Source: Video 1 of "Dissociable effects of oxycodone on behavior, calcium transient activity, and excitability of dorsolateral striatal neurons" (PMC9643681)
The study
The authors use a head-mounted miniature microscope (UCLA Miniscope V3) to record calcium activity in striatal or cortical neurons of freely moving mice, before and after an injection of oxycodone (3 mg/kg, IP), an opioid agonist, or saline, while a webcam records behaviour.

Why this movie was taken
It is the baseline ("Pre") recording, before any oxycodone, in a D1-Cre mouse. A Cre-dependent virus put the calcium sensor GCaMP6f (brighter when calcium rises) mainly into direct-pathway medium-sized spiny neurons of the dorsal striatum. Imaging is through a 1.8 mm GRIN lens implanted above the striatum. Single greyscale panel, raw: no motion correction or background subtraction. Both cell bodies and the surrounding neuropil can fluoresce. Acquired at 20 Hz in sessions of about 5 min; the clip's place in the session and its playback speed are not stated, and many frames in the file are repeats. No scale bar or clock.

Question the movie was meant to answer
What calcium activity do these neurons show before the drug, as a reference for the recording made after it?

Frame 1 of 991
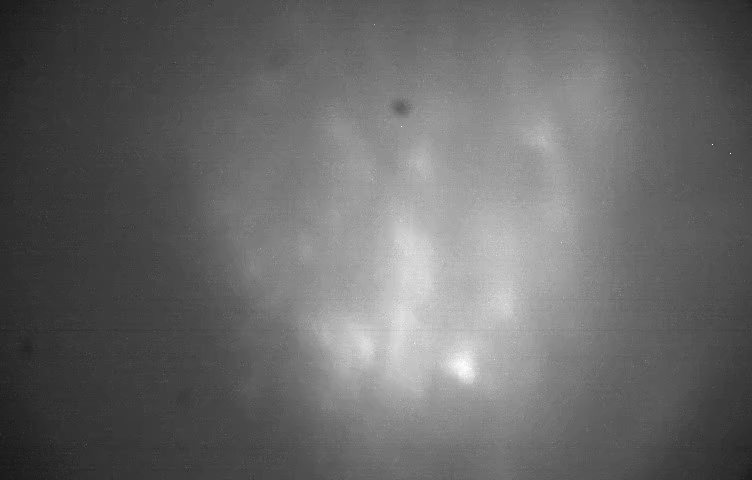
The direct-pathway spiny neurons of the dorsal striatum are being sampled in a freely moving mouse before any opioid. From other work, these GABAergic cells rest strongly hyperpolarized, held down by inward-rectifying potassium channels, and fire only when enough cortical and thalamic glutamate arrives together. Dopamine acting on D1 receptors makes them more responsive, and their output inhibits the substantia nigra reticulata and internal pallidum, which helps release and invigorate movement. Spiking opens voltage-gated calcium channels, and GCaMP6f reports the calcium rise, brightening within a fraction of a second and fading more slowly as calcium is cleared. Oxycodone could change this activity through mu-opioid receptors on striatal neurons and their inputs, or by disinhibiting midbrain dopamine cells; this recording supplies the reference.

At this moment the labelled tissue glows diffusely, probably from dendrites, axons and out-of-focus cells summed through depth by one-photon imaging. One compact, soma-like source stands out strongly, with a few weaker ones nearby, while an elongated hazy band more likely reflects neuropil or overlapping cells. The brightest neuron may be in a calcium transient, but high sensor expression or steadily raised calcium would look the same; only its change over time can tell.

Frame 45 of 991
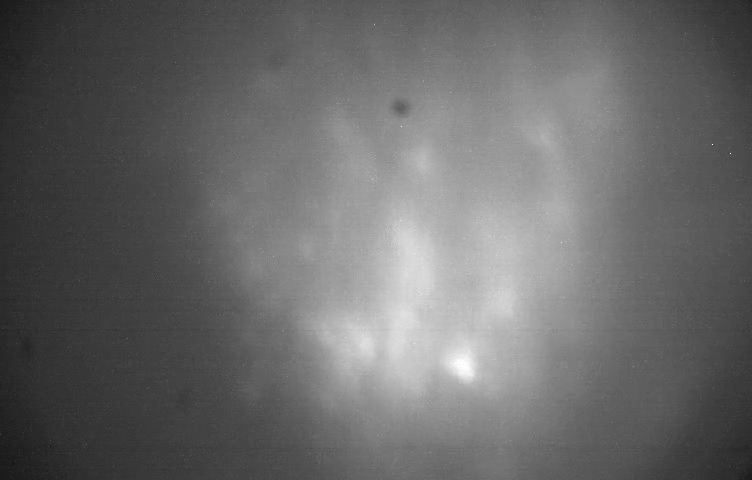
The direct-pathway neurons stay largely quiet over this stretch: no cell body lights up and fades clearly enough to count as a calcium transient. The brightest soma-like source holds nearly the same intensity throughout, as do its weaker neighbours and the hazy band. That steadiness makes a single brief transient a less likely explanation for its brightness. High GCaMP6f expression, steadily raised calcium or a position close to the focal plane now fit better, although sustained firing remains possible because the real time elapsed is uncertain.

Such quiet is what spiny neurons would show when convergent glutamate input is too weak to lift them from their hyperpolarized state; in other recordings they fire sparsely, in small groups tied to particular actions. It does not prove silence, since isolated spikes could be lost in the neuropil glow. Slight softening of some sources is as likely to come from small brain movement as from calcium.

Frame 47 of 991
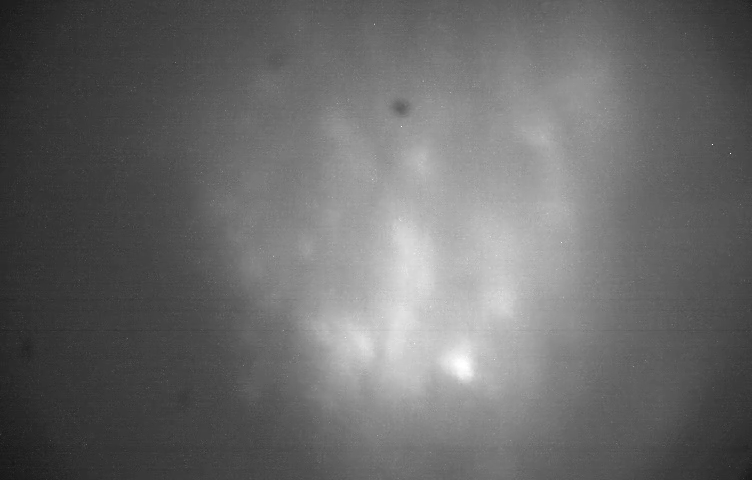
The direct-pathway neurons show no new calcium transient here. The brightest soma-like source, its weaker neighbours and the hazy neuropil band all keep close to their earlier intensity, and none rises independently of the rest. What changes is position: these sources shift slightly together in the same direction, while the specks on the optics stay put. That supports the earlier suspicion of small tissue movement, since calcium entry would brighten individual cells without carrying the whole population sideways.

The striatum has probably moved a little relative to the lens or camera, as happens when a freely moving mouse turns its head or steps, though the behaviour is not visible here. If the mouse did move, these cells were not recruited strongly enough to show it; from other work, only a small subset of spiny neurons joins any one action. The interval is also very short, so weak or slowly building activity could be missed.

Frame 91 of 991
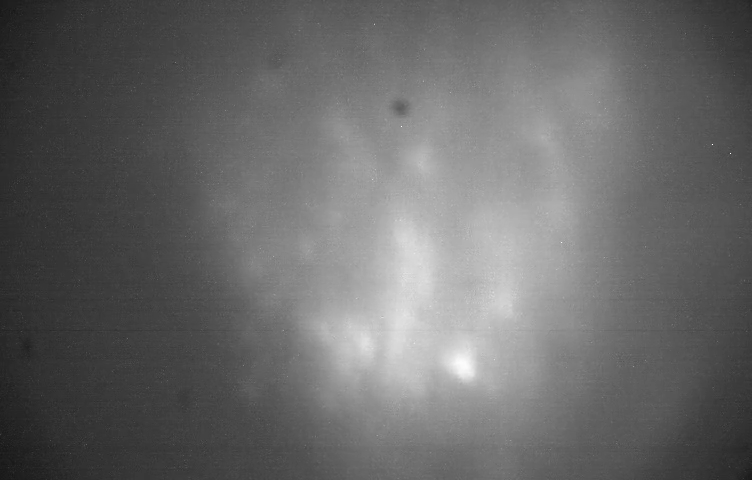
Most of the direct-pathway neurons remain quiet, but one fires a small, brief calcium transient. A compact spot just beyond the source near the brightest soma, on the side away from the band, brightens by about 7% at frame 59 and loses half of that within about four frames. The rise is confined to this one spot, so illumination or whole-field movement does not explain it. A few spikes probably opened voltage-gated calcium channels, after which pumps, exchangers and buffers lowered cytosolic calcium and GCaMP6f released it. So small a gain on such a bright haze shows how easily sparse activity is lost here.

A weak source at the margin, far from the brightest soma, also fades gradually into the haze. It may be the tail of calcium raised before the clip began, but the tissue is shifting slightly, and a small tilt or focal shift could dim a blurred marginal source as easily. The brightest soma and the hazy band hold nearly steady.

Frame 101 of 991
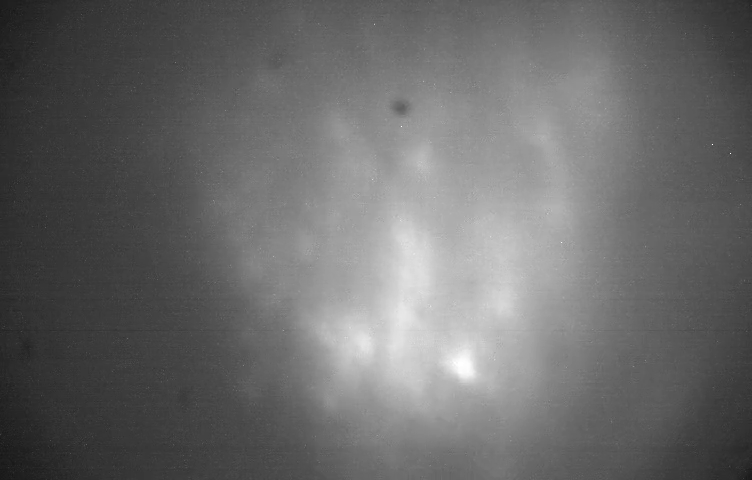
A group of direct-pathway neurons and their surrounding neuropil probably raises calcium together, in the clearest transient so far. The cluster across the band from the brightest soma, the near end of the hazy band and a patch right beside the brightest soma brighten abruptly and peak at about frames 95 to 97. About two thirds or more of the gain is gone by the end in the cluster and band, and a little less beside the soma. A faint source emerges beyond the cluster and remains weakly visible. Sources farther away change less, so a uniform change in illumination does not explain it.

A fast rise and prompt fall fit calcium entry during a brief burst of spikes, followed by clearance and GCaMP6f unbinding. Shared cortical and thalamic input could recruit neighbouring cells, and subthreshold dendritic calcium could add to the neuropil glow. Whether the brightest soma joins in cannot be told: its signal is clipped at the peak, and the tissue around it gains more than it does.

The tissue shifts slightly at the peak and returns, so movement may have accompanied the activity, or a local focal change may have exaggerated it.

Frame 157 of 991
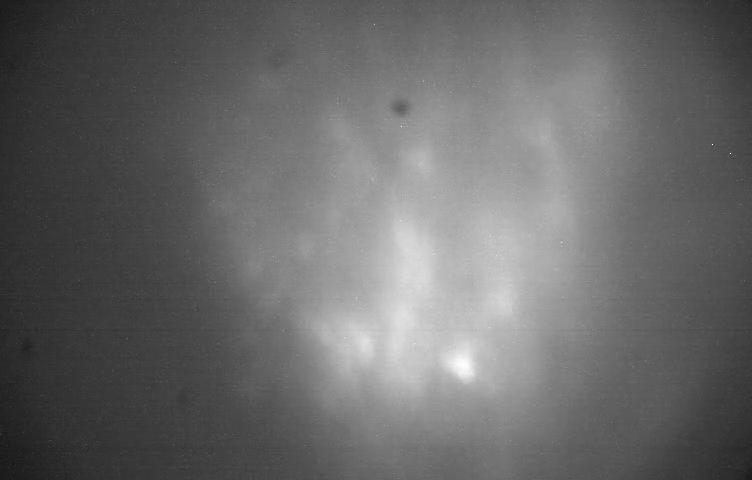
The recruited neurons and their neuropil settle back toward baseline, with no second shared burst. The glow of the cluster and of the near end of the band dims, and the faint source beyond the cluster sinks most of the way into the haze. The fall continues after the tissue has returned to place, which makes calcium decay more likely than a focal artefact. Spiking has probably stopped or become sparse, so pumps and exchangers lower cytosolic calcium faster than it enters, and GCaMP6f dims. The neuropil probably falls as shared excitatory input and dendritic calcium subside.

During this recovery another neuron fires on its own. A dim spot at the margin of the labelled region, beyond the cluster, brightens by about 11% at frame 129 and loses half of that within about four frames. Its isolation suggests a separate excitatory drive rather than an echo of the shared burst. The brightest soma remains prominent, with little further loss once the early fall is over, which supports a high standing baseline.

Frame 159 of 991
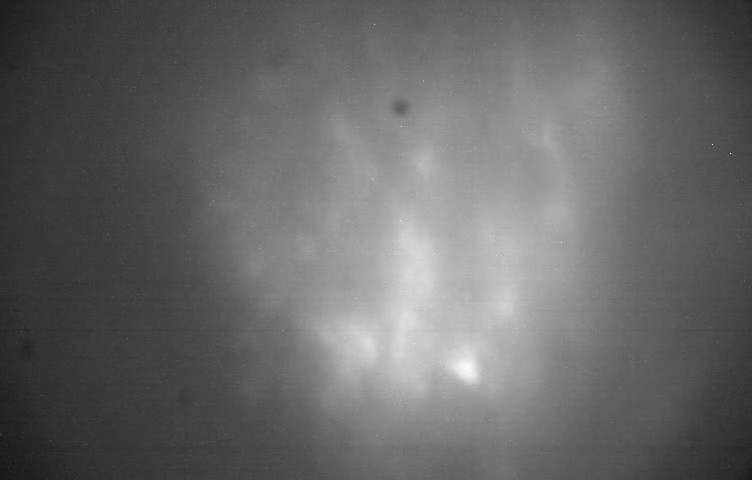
The direct-pathway neurons show no new calcium transient over this very short interval; the striatal tissue moves instead. The brightest soma, its neighbours, the elongated neuropil band and the small source beyond the band's far end all shift together by a similar small amount, while the specks on the optics stay fixed. Calcium entry would brighten particular cells without displacing the whole population, so the brain has probably slipped slightly against the lens or camera, perhaps as the mouse moved its head or stepped.

The compact source on the other side of the band from the brightest soma looks softer, while a streak near the opposite margin looks a little crisper. Such opposite changes fit a slight tilt or focal shift better than calcium falling in one group and rising in another. The brightest soma keeps its high standing signal. If the mouse did move, any spikes it evoked in these cells were too few, or too recent, for GCaMP6f to reveal here.

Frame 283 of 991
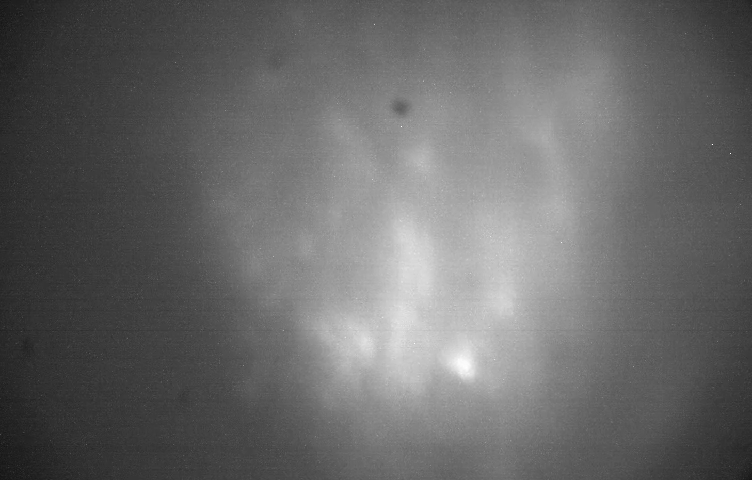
A small group of direct-pathway neurons at the margin of the labelled region, far from the brightest soma, fires a brief calcium transient and recovers. Two or three adjoining compact spots emerge from near-background, peak at about frame 197, lose half their gain within about eight frames and then sink back into the haze, while the brightest soma, its cluster and the band hold nearly steady. This is the most convincing activity so far: a focal shift or change in illumination should have altered other sources too, and tissue displacement cannot create new spots in one place. A diffuse tail of glow spreads from them along the margin, probably dendrites, neuropil or out-of-focus neighbours.

Converging cortical and thalamic input probably lifted these cells to a short burst. The spots may be neighbouring somata, or one cell with proximal dendrites.

Smaller transients follow elsewhere. The spot beyond the source near the brightest soma rises again, weakly, at 215, and a soft source between the band and the brightest soma rises by about 6% at 273. Such scattered firing fits sparse, local recruitment, which other work links to particular actions, though behaviour is unseen here.

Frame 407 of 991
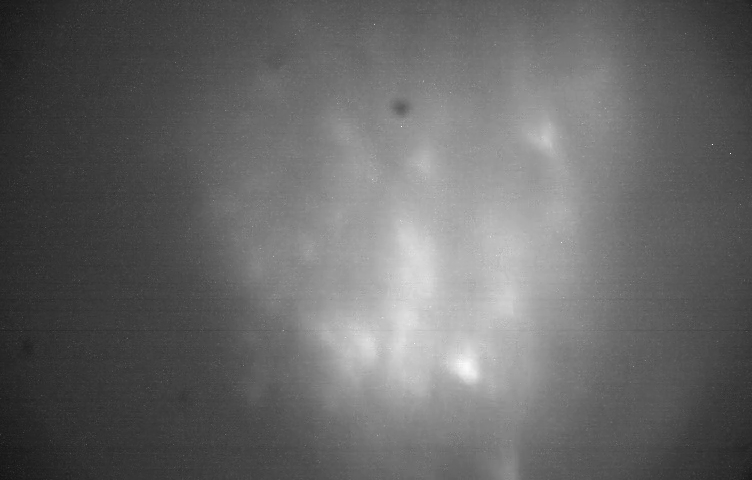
A direct-pathway neuron near the margin, on the far side of the field from the brightest soma, enters a slow calcium rise. Its faint streak sharpens into a compact, soma-like spot, climbing in steps from about frame 371 to a peak at 397 and easing slightly by the end. It stays raised while the tissue lies to either side of its resting place, so displacement alone does not explain it. A stepwise build-up fits repeated spikes adding calcium faster than it is cleared.

At the top of this climb a long, thin strand flares, running from the field edge past the brightest soma almost to that neuron. It lights within about six frames, peaks at 397 to 399 and is already fading: its thin length returns nearly to baseline, while the part at the field edge has lost half its gain. This is probably a bundle of axons or dendrites, or neuropil confined between unlabelled structures; whether it belongs to the marginal neuron cannot be told.

Smaller transients come first: the spot beyond the source near the brightest soma at 299, a source at the field edge beyond the near end of the band at 331 and 377, and a faint spot far from the brightest soma at 365. The brightest soma and its cluster show no matching rise.

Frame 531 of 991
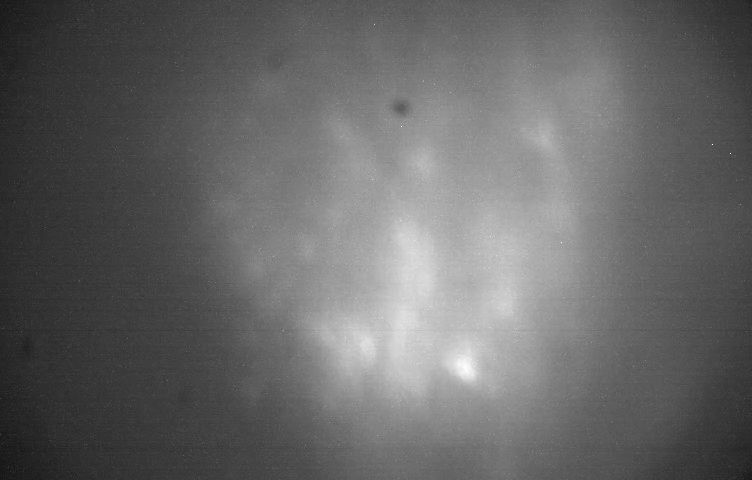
The activity passes to other direct-pathway neurons. A compact, soma-like spot at the end of the band farther from the brightest soma flickers at frame 415, flares at 425 and sinks back into the haze. A narrow streak at the band's near end also rises at 425 and falls nearly to baseline, then fires far more strongly at 453 and again at 461 before subsiding. Separate peaks, rather than one long plateau, mean repeated bursts in that cell. The far spot does not share the later ones, so these are at least two sources with partly shared input. The band therefore contains active neurons, not only diffuse neuropil as first suggested.

Other small sources join in turn: one beside the band's far end at 413, one just beyond its near end at 419, the source at the field edge at 435, and one beyond the cluster at 461. Such staggered activity fits small groups recruited by different cortical and thalamic inputs.

Meanwhile the marginal neuron dims gradually, as expected when spiking slackens and calcium is cleared, while what remains of the strand at the field edge fades much sooner. The brightest soma barely changes, which argues against a field-wide cause.

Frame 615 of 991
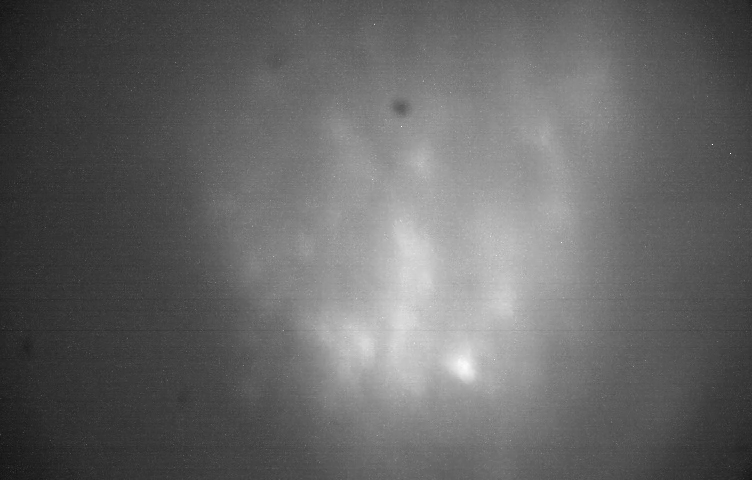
The direct-pathway neurons return to a mostly quiet state, and the main change is the continued recovery of the marginal neuron across the field from the brightest soma. Its compact glow shrinks gradually to a faint streak, without flaring again, while the brightest soma stays nearly constant. Firing there has probably tapered off, letting pumps and exchangers lower cytosolic calcium. GCaMP6f decays quickly after isolated spikes, so a fade this gradual could mean that firing dwindled rather than stopped at once. Brief transients in the same clip halve within about four to eight frames, so the sensor's own decay is unlikely to set the pace.

One small transient interrupts the quiet. The soft source between the band and the brightest soma, which rose once before at 273, brightens by about 6% at frame 541 and is halfway down within about four frames. Neither of the band's recently active sources flares again. Probably no convergent cortical and thalamic input is strong enough to lift a group of these cells from their hyperpolarized state, although isolated spikes could still be hidden in the neuropil glow.

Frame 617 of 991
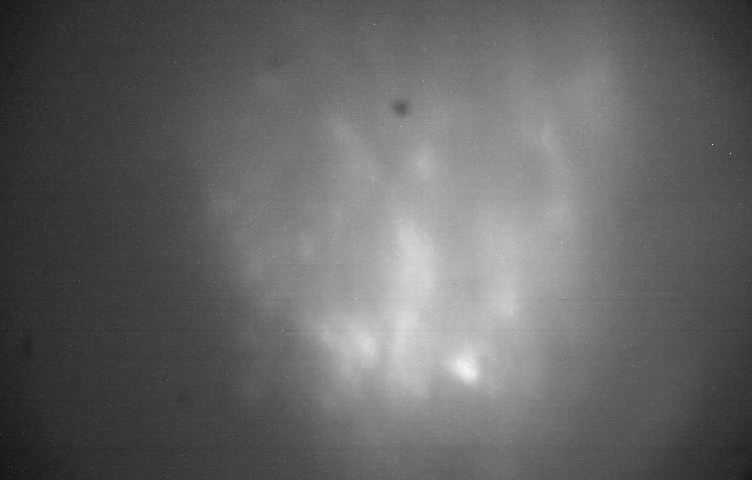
The direct-pathway neurons add no new calcium transient here; the striatal tissue simply slips a little beneath the lens. The brightest soma, the elongated band, the source across the band and the small source beyond its far end all shift together by a similar small amount, while the specks on the optics stay fixed. Calcium entry could not carry separate cells sideways in step, so the mouse has probably moved its head or stepped, as suspected in earlier shifts, though the behaviour is unseen.

The small source beyond the band looks slightly softer and a faint streak beside it slightly crisper, which fits a slight tilt or focal change better than opposite calcium changes in neighbouring cells. The brightest soma keeps its high standing signal. If the mouse did move, that movement recruited no visible group of these neurons, but the interval is too short to exclude spikes whose GCaMP6f signal has yet to build.

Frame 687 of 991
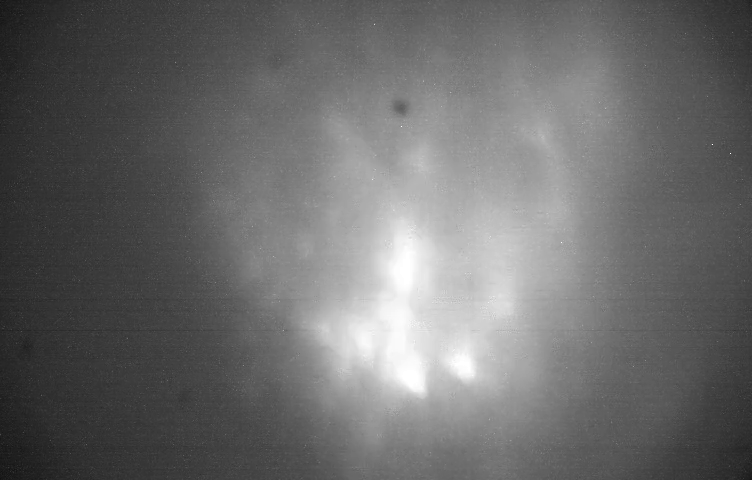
The direct-pathway neurons along the elongated band raise calcium together in the strongest event so far. Several smaller rises come first. A compact spot beside the band, on the side away from the brightest soma, fires at frame 635. The streak at the band's near end rises modestly at 665. A source near the brightest soma, on the side away from the band, then flares at 673 and has lost about half its gain when the main event begins. At about 681 a faint spot farther out lights, and by 687 the band is bright along its length, with a sharp, soma-like source at the end nearest the brightest soma, where only haze was visible, and the cells across the band join in. Distant sources change much less, and the slight tissue shift cannot explain so large a local gain.

Strong shared cortical and thalamic input has probably driven several neighbours to burst almost at once, with dendritic calcium adding to the glow; in other work, nearby spiny neurons are co-active more than distant ones (PMC12844889). This supports the view that the band contains active cells. The brightest soma rises only a little, perhaps from neighbours' scattered light, and near-saturation hides the true amplitudes. No decay of the main event is visible yet.

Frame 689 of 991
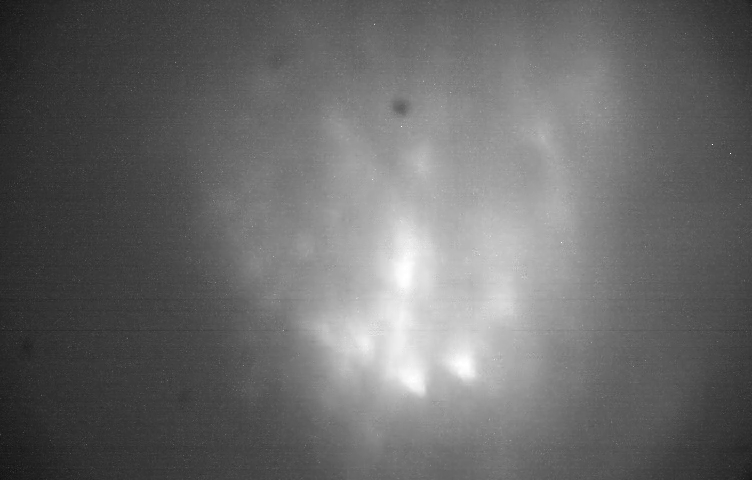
The direct-pathway neurons along the band are already coming down from their shared calcium rise. The glow filling the band and the spaces between cells falls sharply, and the cells across the band dim with it, while compact cores at both ends of the band stay raised. The sources hold almost the same positions, so sideways movement does not explain the loss, though a brief focal change could add to it.

The common drive has probably ended or weakened, letting pumps, exchangers and buffers lower calcium as GCaMP6f releases it. Fine dendrites, with more membrane for their volume, usually clear calcium faster than cell bodies, which could explain why the haze falls first. Near-saturation in the cores may hide part of their decline, however. The glow around the brightest soma also recedes while its core persists, supporting scattered light from neighbours as part of its small rise. So quick a fall suggests a brief synchronous burst rather than sustained firing, but playback speed is unknown.

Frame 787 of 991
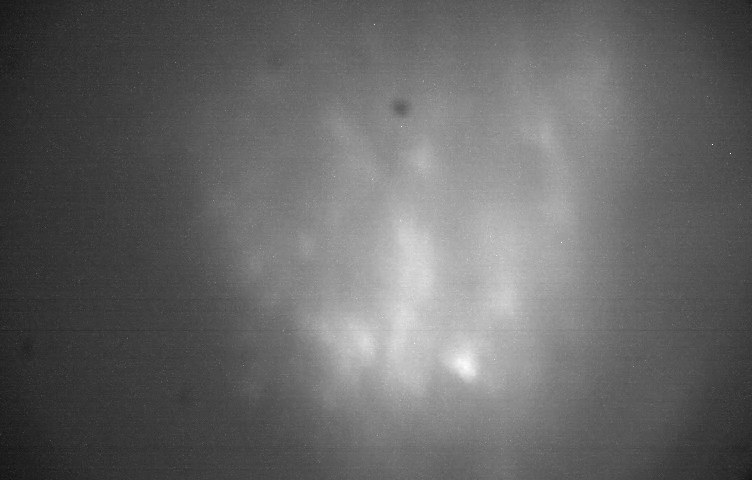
The direct-pathway neurons along the band finish recovering from their shared burst, and the group does not fire again. Most of the fall comes early: the compact cores at both ends lose their brightness, then a weak remnant at the end nearest the brightest soma fades more slowly into haze. The cells across the band also settle and then hold steady. Synchronous spiking has probably stopped, so calcium extrusion outpaces entry and the neurons return to their hyperpolarized state as excitatory drive wanes. The brightest soma outlasts its neighbours' whole transient, again favouring a high standing signal over participation in their burst.

Two single sources still fire in this quiet. A spot far from the brightest soma, beyond the band's far end, rises by about 10% near frame 720 and is halfway down within about four frames. The spot beyond the source near the brightest soma, active several times already, rises weakly at 769. Local drive therefore continues without recruiting the band.

The streak across the field, where a marginal neuron built up earlier, briefly sharpens near 745 and fades. That may be a small calcium transient, but a slight focal shift could mimic so weak a change.

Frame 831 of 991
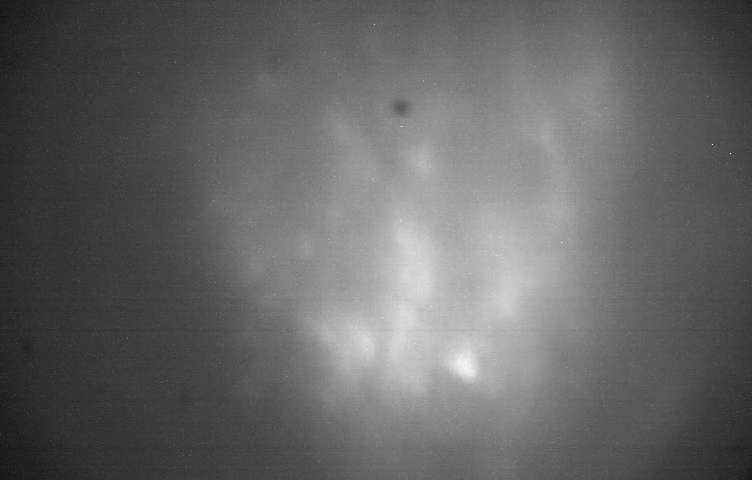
The direct-pathway neurons stay quiet through most of this interval. At its very end, a source near the brightest soma, on the side away from the band, probably begins a calcium transient. A compact spot just beyond the standing patch brightens abruptly, with a broad halo spreading toward the nearby margin, while the band keeps nearly the same intensity. Brief rises have appeared at or close to this place before, at 59, 299 and 769, so one cell, or a pair of close neighbours, is probably being driven repeatedly. The halo is wider this time, which suggests a source partly below the focal plane, or neuropil recruited alongside it.

The brightest soma does not rise with its neighbour, and its core looks slightly softer, as does the streak across the field. A slight focal shift therefore probably accompanies the event, but defocus alone should not add light around only one source. The preceding steadiness also shows that the band's shared burst left no lingering activity visible here. No decay is seen yet.

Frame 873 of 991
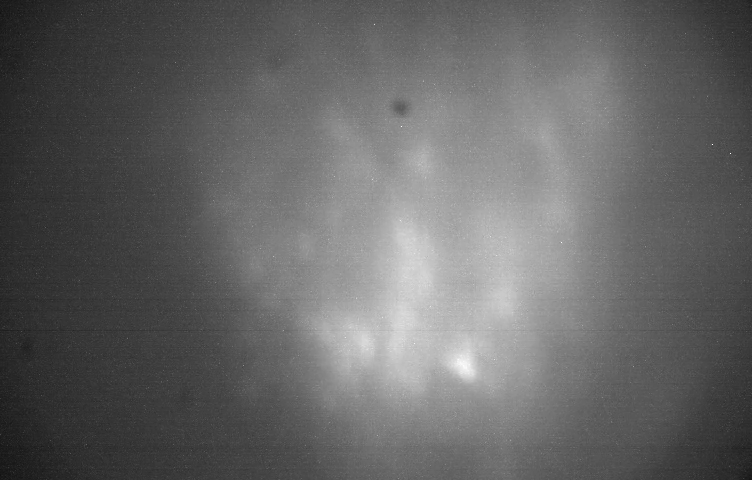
The source near the brightest soma, on the side away from the band, comes back down from its calcium rise. The compact spot and the broad halo toward the margin peak at about frame 833, lose half of the gain by about 837 and then hold close to baseline with no second flare. A sudden local gain followed by a prompt fall, with the same pace as the other brief events here, makes a calcium transient the likeliest reading: excitatory drive probably lapsed after a few spikes, leaving pumps and exchangers to clear the calcium. The halo and core fade almost together, which fits scattered light from a cell below focus or co-active neuropil, but cannot separate them.

The brightest soma regains a slightly tighter outline as the halo goes, so a small focal shift may have come and gone with the event and altered its apparent size.

The band, the cells across it and the distant streak barely change, so this activity recruited no visible wider group, and the brightest soma keeps its high standing signal.

